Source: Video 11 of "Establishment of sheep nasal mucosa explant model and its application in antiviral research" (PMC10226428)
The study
The authors cut 8 mm discs of nasal mucosa from healthy 6-month-old lambs, mainly from the inferior nasal concha, and culture them at an air-liquid interface on transwell membranes at 37°C. They assess the condition of the explants over time in culture, then use them to study infection with pseudorabies virus and the effects of nasal Bacillus subtilis.

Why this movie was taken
It appears to belong to the basic description of the cultured explants, in which cilia were filmed at different culture times. The file has no descriptive caption; the number 11 may mean culture day 11, but this is not stated. For these recordings the explant was folded so that the cilia faced outward, and the folded position was filmed with an ordinary light microscope. The methods for this test mention no stain, fluorescent marker or infection. Single view, with no printed clock or scale bar; frame interval and magnification are not given.

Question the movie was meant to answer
Is there ciliary movement along the folded edge of the explant, and if so, where and what is it like?

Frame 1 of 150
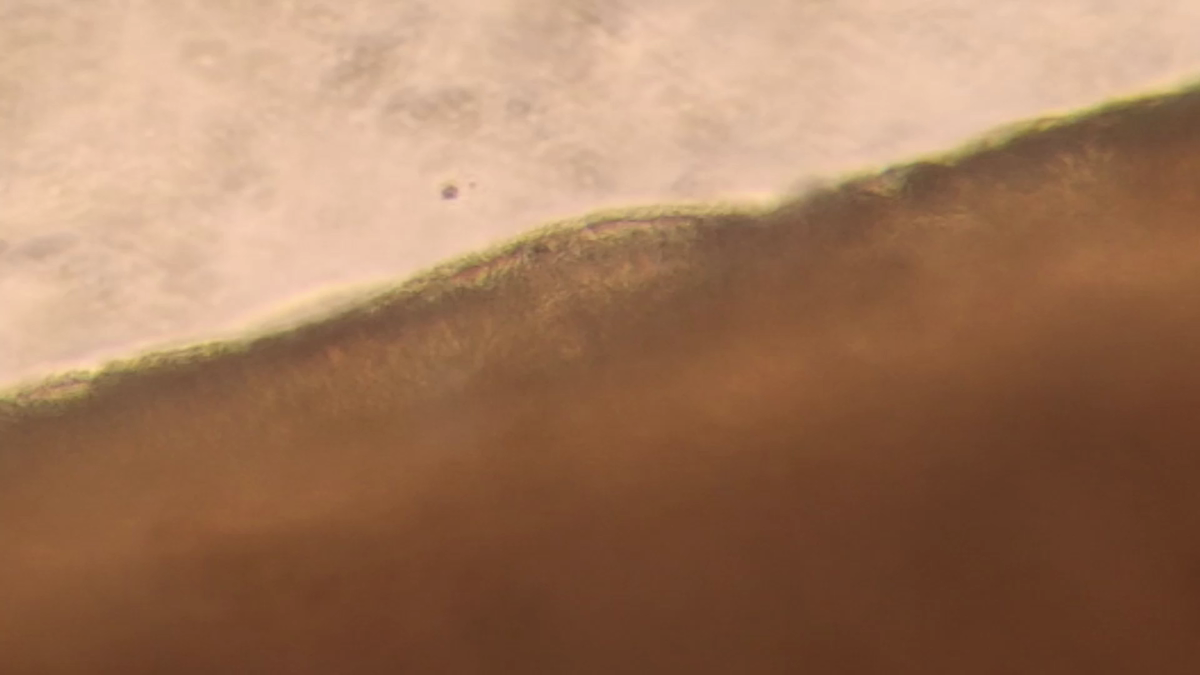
The explant is sheep nasal mucosa, folded so that its airway-facing surface forms the boundary with the clear fluid. In healthy respiratory mucosa, this surface is a pseudostratified epithelium: multiciliated cells stand among mucus-secreting goblet cells, basal cells below them replace losses, and a vascular, glandular lamina propria supports the sheet. Each motile cilium bends when ATP-driven dynein arms slide its microtubule doublets. Neighbouring cilia beat slightly out of phase, typically several to more than ten times a second, and the resulting waves carry mucus and trapped particles away. In culture the tissue has lost its blood supply and is fed through the membrane from below, so persistent beating would show that surface cells still have energy, intact axonemes and a working surface. The movie tests whether that activity remains along the fold.

At this moment the mucosa keeps a continuous, gently undulating border, with no large gap or shed sheet of cells. A thin, slightly rough refractile rim follows much of it, which could be cilia, mucus or simply the optical edge of thick tissue; individual cilia are not resolved. Fine streaks just inside may be surface texture. One still frame cannot show beating; rapid, repeated flicker at the rim, or drift of the small particle nearby, would be informative.

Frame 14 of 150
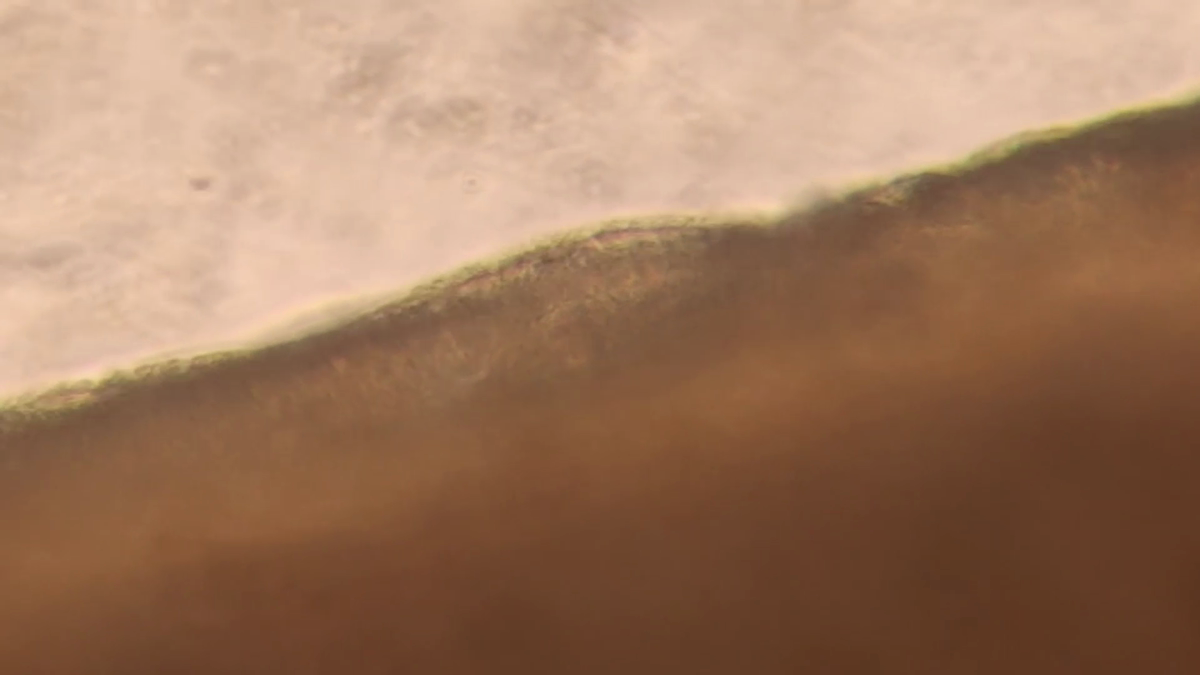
The fluid beside the mucosa is flowing, and the surface layer is already restless, which together point to beating cilia. The particle seen at first travels along the fold, bends toward the epithelium and vanishes at the rim on the slope just below the crest by frame 6. A second particle enters near the lower end while the first is still visible, so it is certainly another one. It runs parallel to the fold in the same direction at a steady pace, covering roughly 1.4% of the field width per frame. The tissue and the smudges behind the fluid shift together by less than this, so movement of the recording cannot explain the travel, and the shared direction does not fit Brownian motion.

The slope where the first particle disappeared carries a fine, hair-like fringe that changes shape from frame to frame, about four times as much as the quiet notch. The rough lower end does nearly the same. Beating cilia would both stir such a fringe and drag fluid along it, and could draw a particle in; mucus may have caught it, or it may only have passed behind the edge. Individual strokes are not resolved, and convection could still add to the flow.

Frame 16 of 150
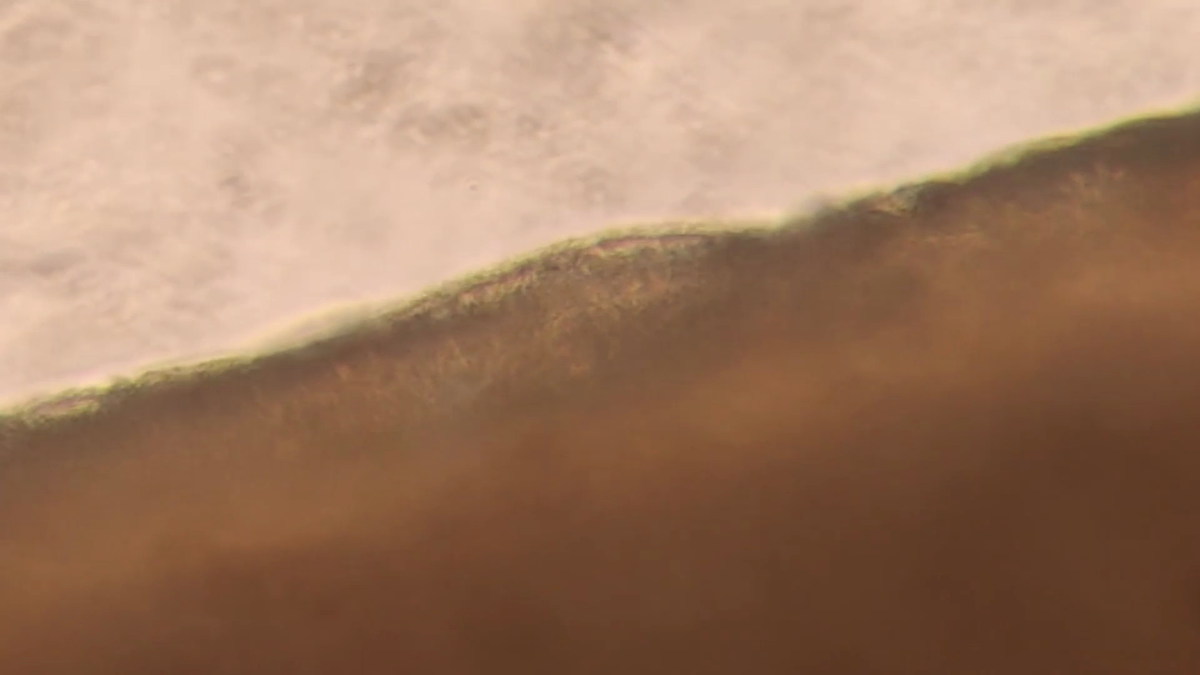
The current beside the mucosa continues: the darker particle advances by similar steps in the same direction along the fold, blurring as it probably leaves the focal plane. Steady travel is what many asynchronously beating cilia would produce, since their separate strokes merge into a near-constant push on the fluid. It does not by itself prove that cilia are the source.

The fringe at the lower end and on the slope below the crest keeps reshaping between successive frames, while the border at the notch stays quiet. The whole view shifts a little, tissue and fluid-side smudges together, so this is movement of the recording; the explant shows no settling or contraction of its own.

A fainter speck nearer the crest does not travel with the current. It is probably dirt in the light path, so it says nothing about how the flow varies with depth.

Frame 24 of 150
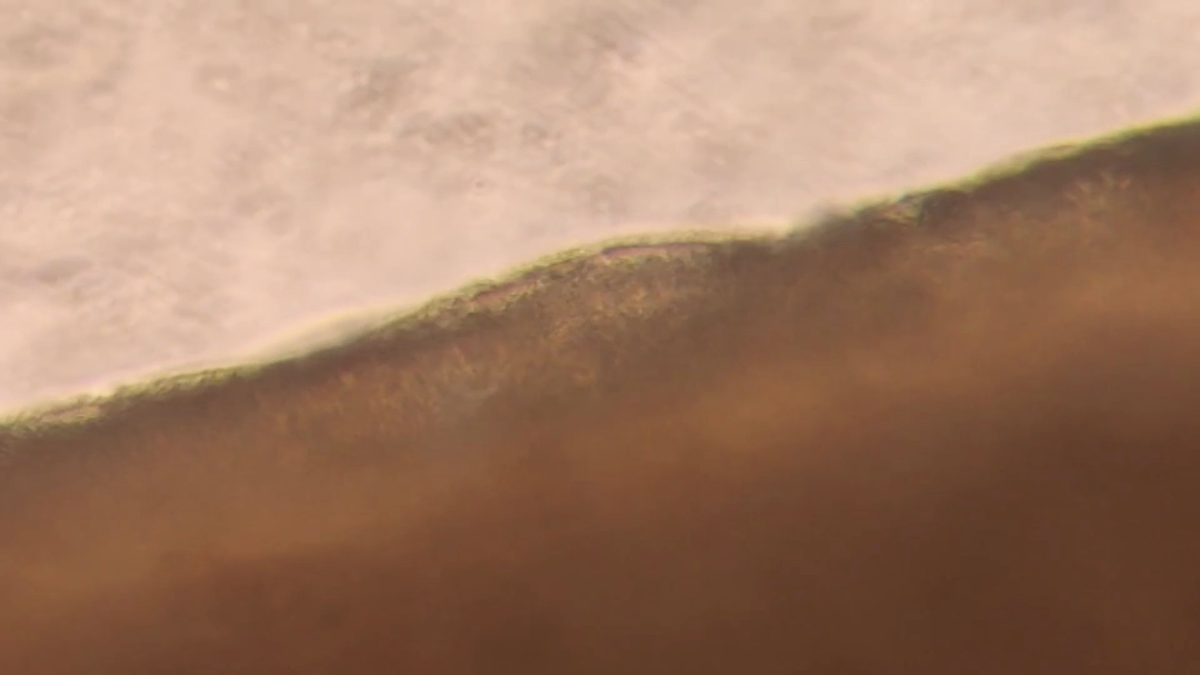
The current along the fold persists. The darker particle keeps going in the same direction at much the same pace, but swells into a faint ring as it probably leaves the focal plane. Larger, blurrier rings, probably particles farther out of focus, drift the same way more slowly. Flow at several depths therefore shares one direction, as fluid dragged by a ciliated surface would, with slower movement farther from it; convection could also have layers.

The surface fringe at the lower end and on the slope below the crest goes on changing shape with each frame, over deeper streaks that hold still. Neighbouring bits of fringe change independently, which suits many small beating structures better than a change in focus, since refocusing would alter the whole stretch together. No single stroke is resolved.

The mucosa and the fluid-side smudges move across the view together, so the recording is moving, not the explant. The faint speck near the crest does not follow the current and is probably dirt in the light path.

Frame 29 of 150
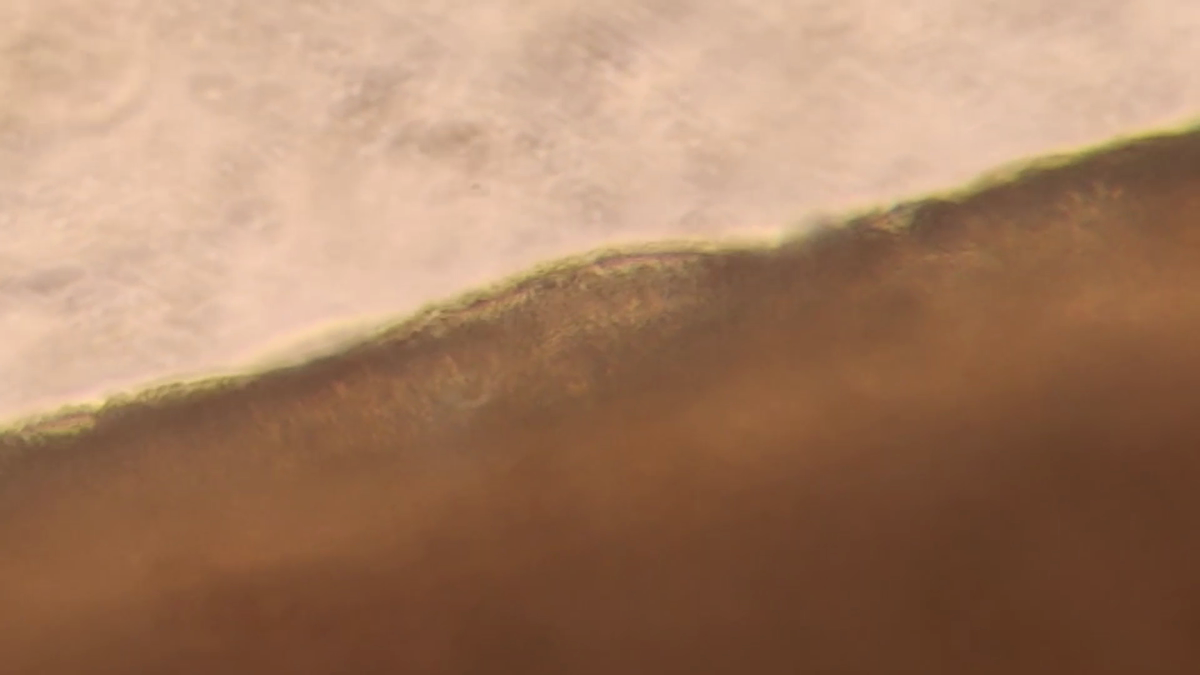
The rough stretch of rim at the lower end is one of the most active parts of the surface. Its fine outline and the layer around a small lens-shaped feature roughen, smooth and sharpen from frame to frame without a trend, about four times as much as the border at the notch. The hair-like fringe on the slope up to the crest changes just as strongly. The smooth bulge between them stays quiet, though it is blurred, so cilia there could be missed. Cilia beating faster than the camera can follow would give this irregular, patchy change; a change in focus would not stop so abruptly at the edges of each stretch.

The fluid still moves: the same particle, now a faint ring, advances along the fold toward the crest, and larger blurred ones follow more slowly. This keeps local activity and transport together in time, although it does not show which patch drives the flow.

The mucosa and the fluid-side smudges shift as one, so the apparent retreat is movement of the recording, and the border remains intact.

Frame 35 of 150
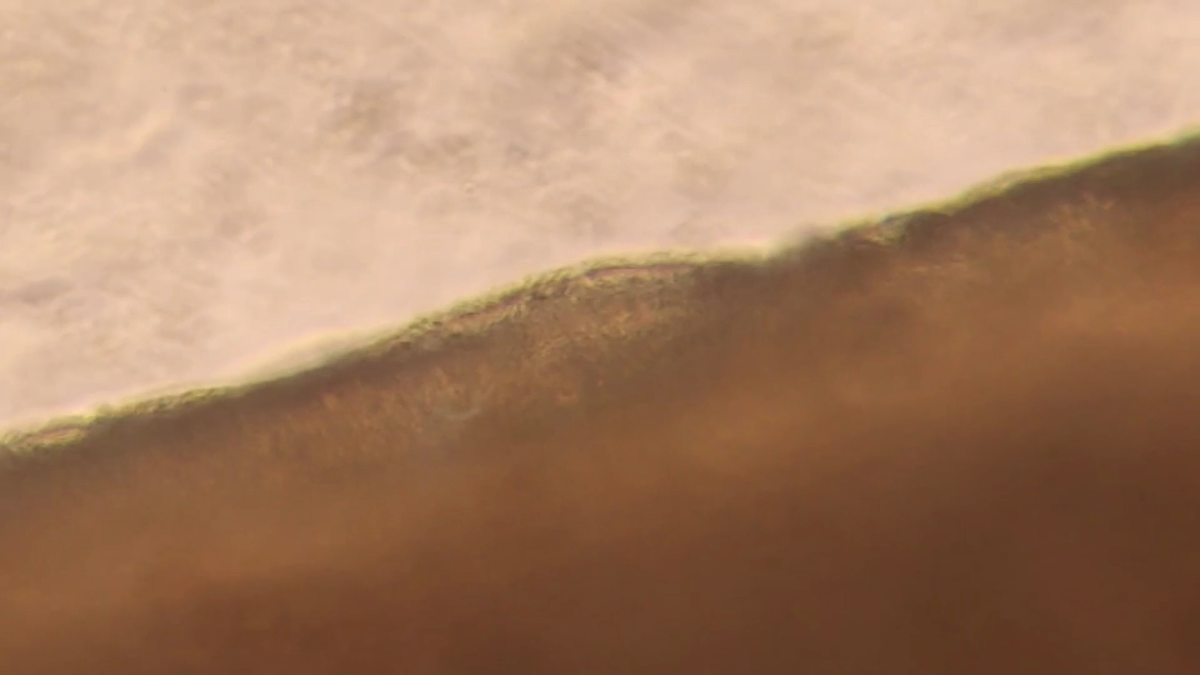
The rim above the notch changes in a way the tissue beneath does not. Its bright layer thickens, thins and seems to split into two contours in no steady order, while the dark bump and streaks just below keep their form. The border over the dark bump itself is as sharp as any, yet barely changes, so camera shake or focus alone cannot account for the nearby activity. A beating ciliary border sampled too slowly would look like this, and the stretch joins the lower end and the slope below the crest as a likely ciliated site. Mucus carried on the cilia may contribute, and no stroke is resolved.

The fluid off the crest is flowing too. The blurred ring-like particle passes it in the usual direction at its earlier pace, whereas the faint speck there does not travel and is probably dirt in the light path.

The apparent retreat of the fold is shared by the fluid-side smudges, so it is movement of the recording.

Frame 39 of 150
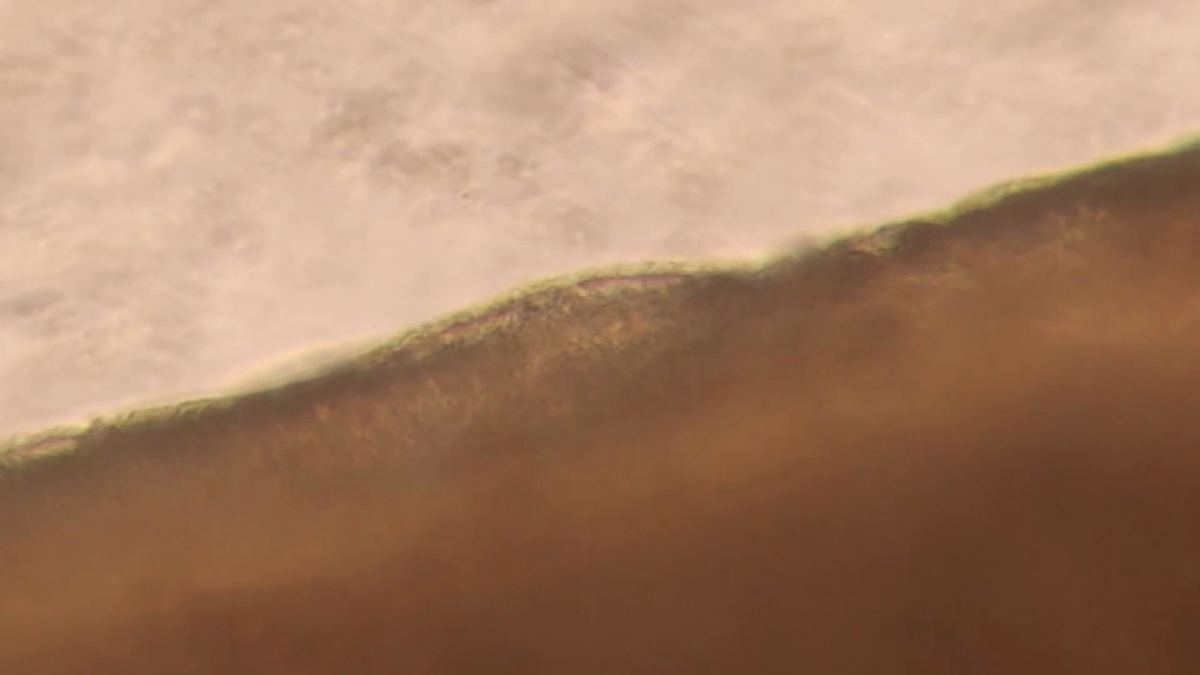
The surface layer above the notch keeps reshaping while the tissue under it holds its pattern. It varies between a broad, smooth band and a rougher, double-edged one, and the fringe at the lower end and on the slope below the crest changes even more. The larger step of the whole fold at the end is matched by the fluid-side smudges, so the recording moved and the epithelium did not; its border stays intact.

Movement of the view and small changes in focus affect the entire edge together. The surface changes are instead confined to separate stretches, and in the finest-textured ones adjacent spots vary independently. This favours many cilia beating out of step, perhaps with mucus riding on them, although no stroke is resolved.

The current also continues beyond the crest: the blurred ring-like particle advances in the same direction as before. The stationary speck near the crest is probably dirt in the light path and is no evidence that the flow stops there.

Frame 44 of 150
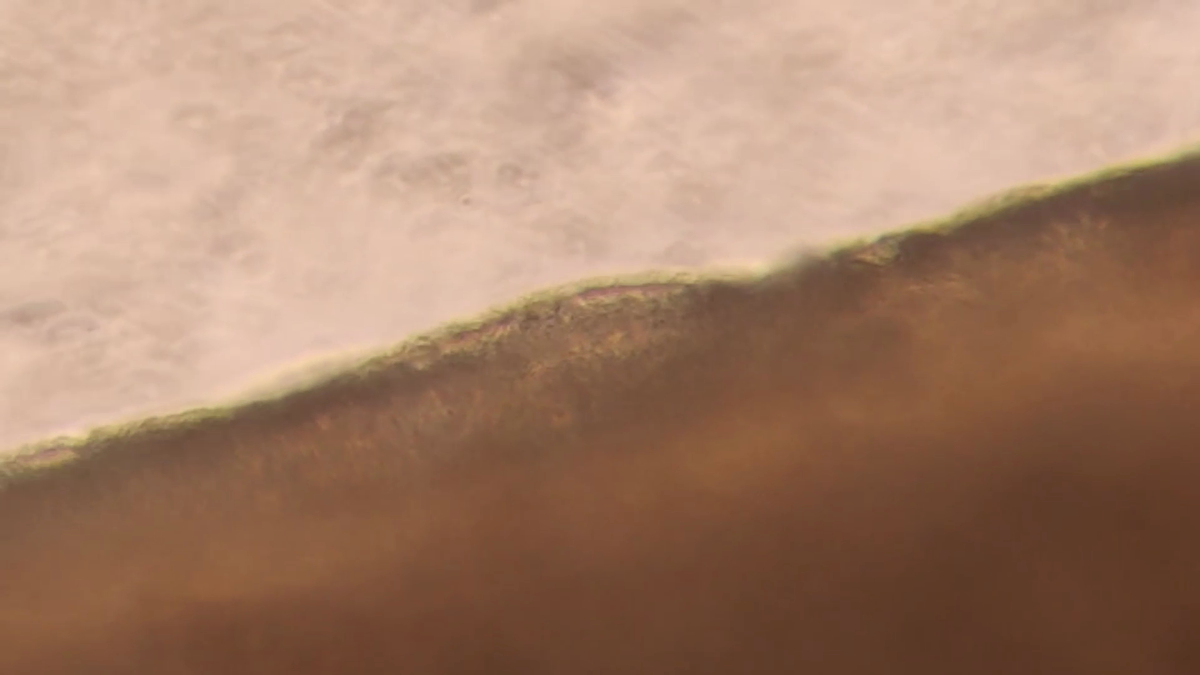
A new particle shows the current close to the rough lower stretch of the fold. It enters there and advances toward the crest by nearly equal steps of about 1.7% of the field width per frame, keeping almost the same distance from the epithelium. It is somewhat faster than the earlier particle was when it passed this end of the fold farther from the tissue. That older particle, now a faint ring, is still moving the same way beyond the crest. The tissue makes only a small shift early on, shared with the background smudges, so movement of the recording cannot explain the travel.

Steady transport fits many cilia beating out of phase, and faster flow nearer the surface would fit a push from the epithelium, though two particles at unknown depths are slim evidence. Convection could also carry particles.

Below this track, the lower rim's outline keeps alternating between scalloped and smoother while its lens-shaped feature persists. Local surface activity and nearby flow together strengthen this stretch as a ciliary site, although no individual stroke is resolved.

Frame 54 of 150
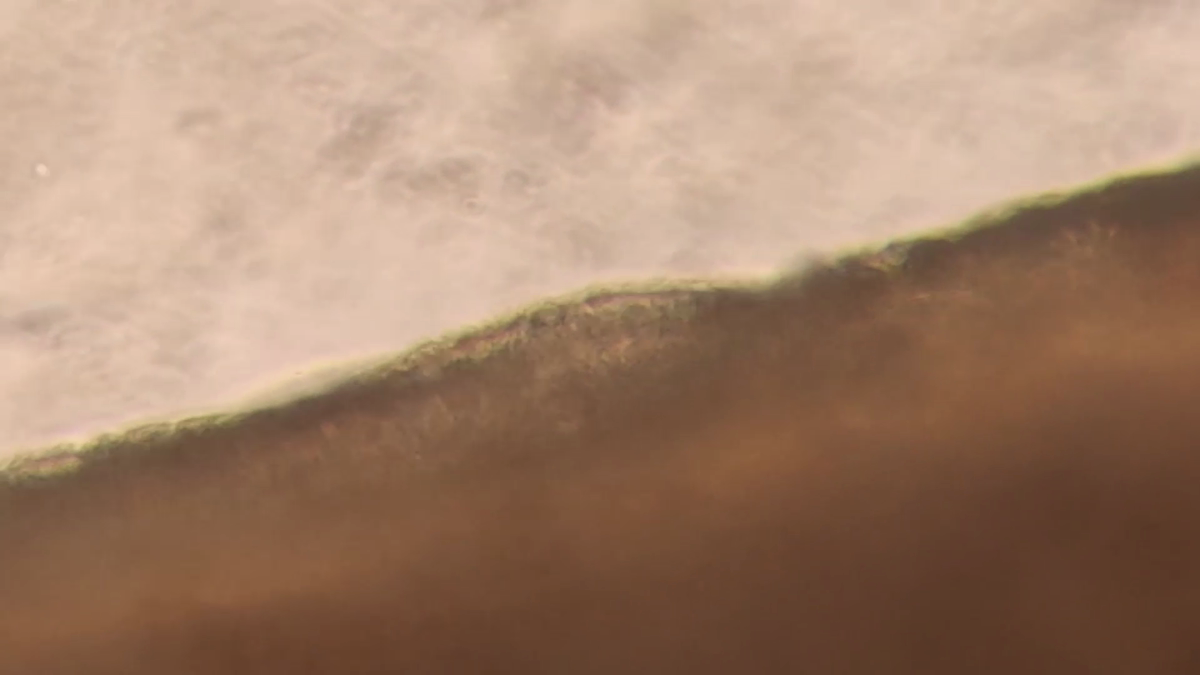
The mucosal surface stays active while the tissue beneath it holds still. Above the notch, the refractile layer again varies among smooth, lumpy and double-edged forms, and the fringe at the lower end and on the slope below the crest fluctuates several times more than the notch border. The changes follow no order that could be read as a beat, probably because each stroke is faster than the camera can follow.

Transport continues along the fold. The particle off the lower end fades early on, while the older blurred ring drifts on past the notch. Late on, a small bright particle enters well away from the lower end and takes several steps in the same direction, so the flow extends far beyond the surface layer. Ciliary pumping can drag a deep layer of fluid by viscosity, but convection would also allow it.

The fold jumps back and forth in this interval, and the fluid-side smudges jump with it, so this is movement of the recording. The speck near the crest does not travel and is probably dirt in the light path.

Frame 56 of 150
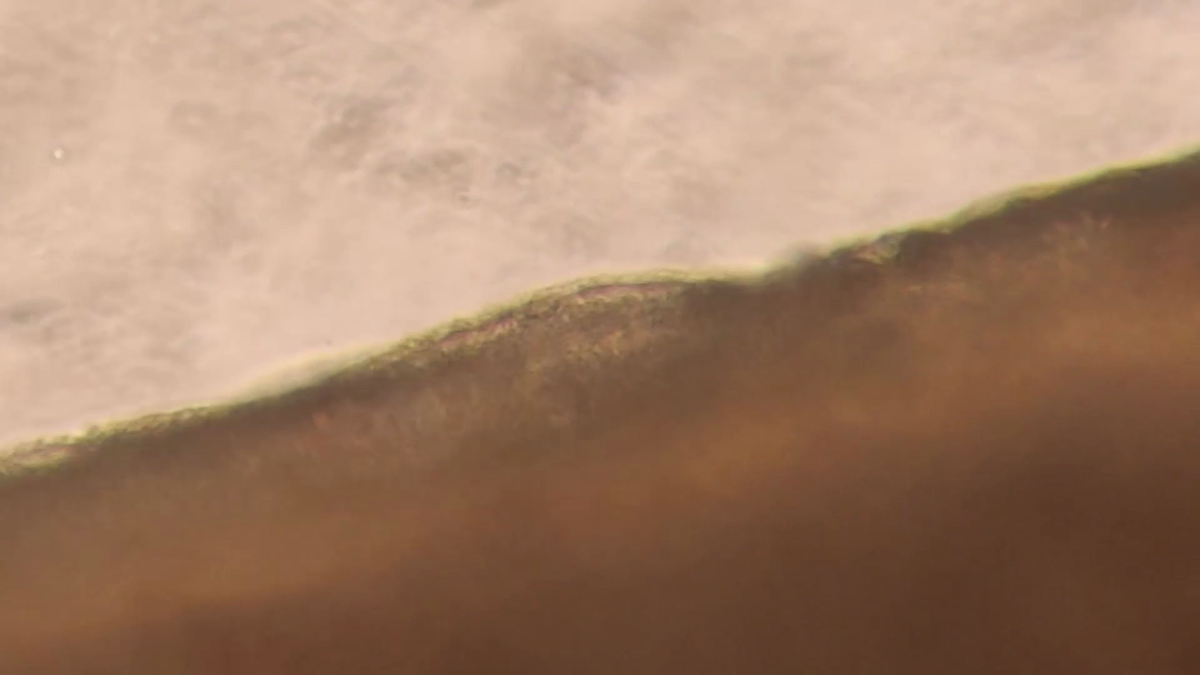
Fluid farther from the mucosa is also flowing, so the current is not confined to the layer next to the epithelium. The bright particle noted at the end of the last interval keeps going for two more steps, parallel to the fold and in the same direction as earlier particles. It moves more slowly than the particle that passed closer to the lower end. Many cilia beating out of phase could sustain such transport by viscous drag, with the push weakening outward; in human nasal samples, beads nearest the ciliated edge likewise move fastest (PMC5510807). Depth is unknown here, however, and flow this far out could also include convection.

The mucosa and the background smudges jump together, so this is movement of the recording. Through it, the lower rim again changes from lumpy to streaked to granular, and the slope below the crest and the rim beyond the notch also keep reshaping. No stroke is resolved.

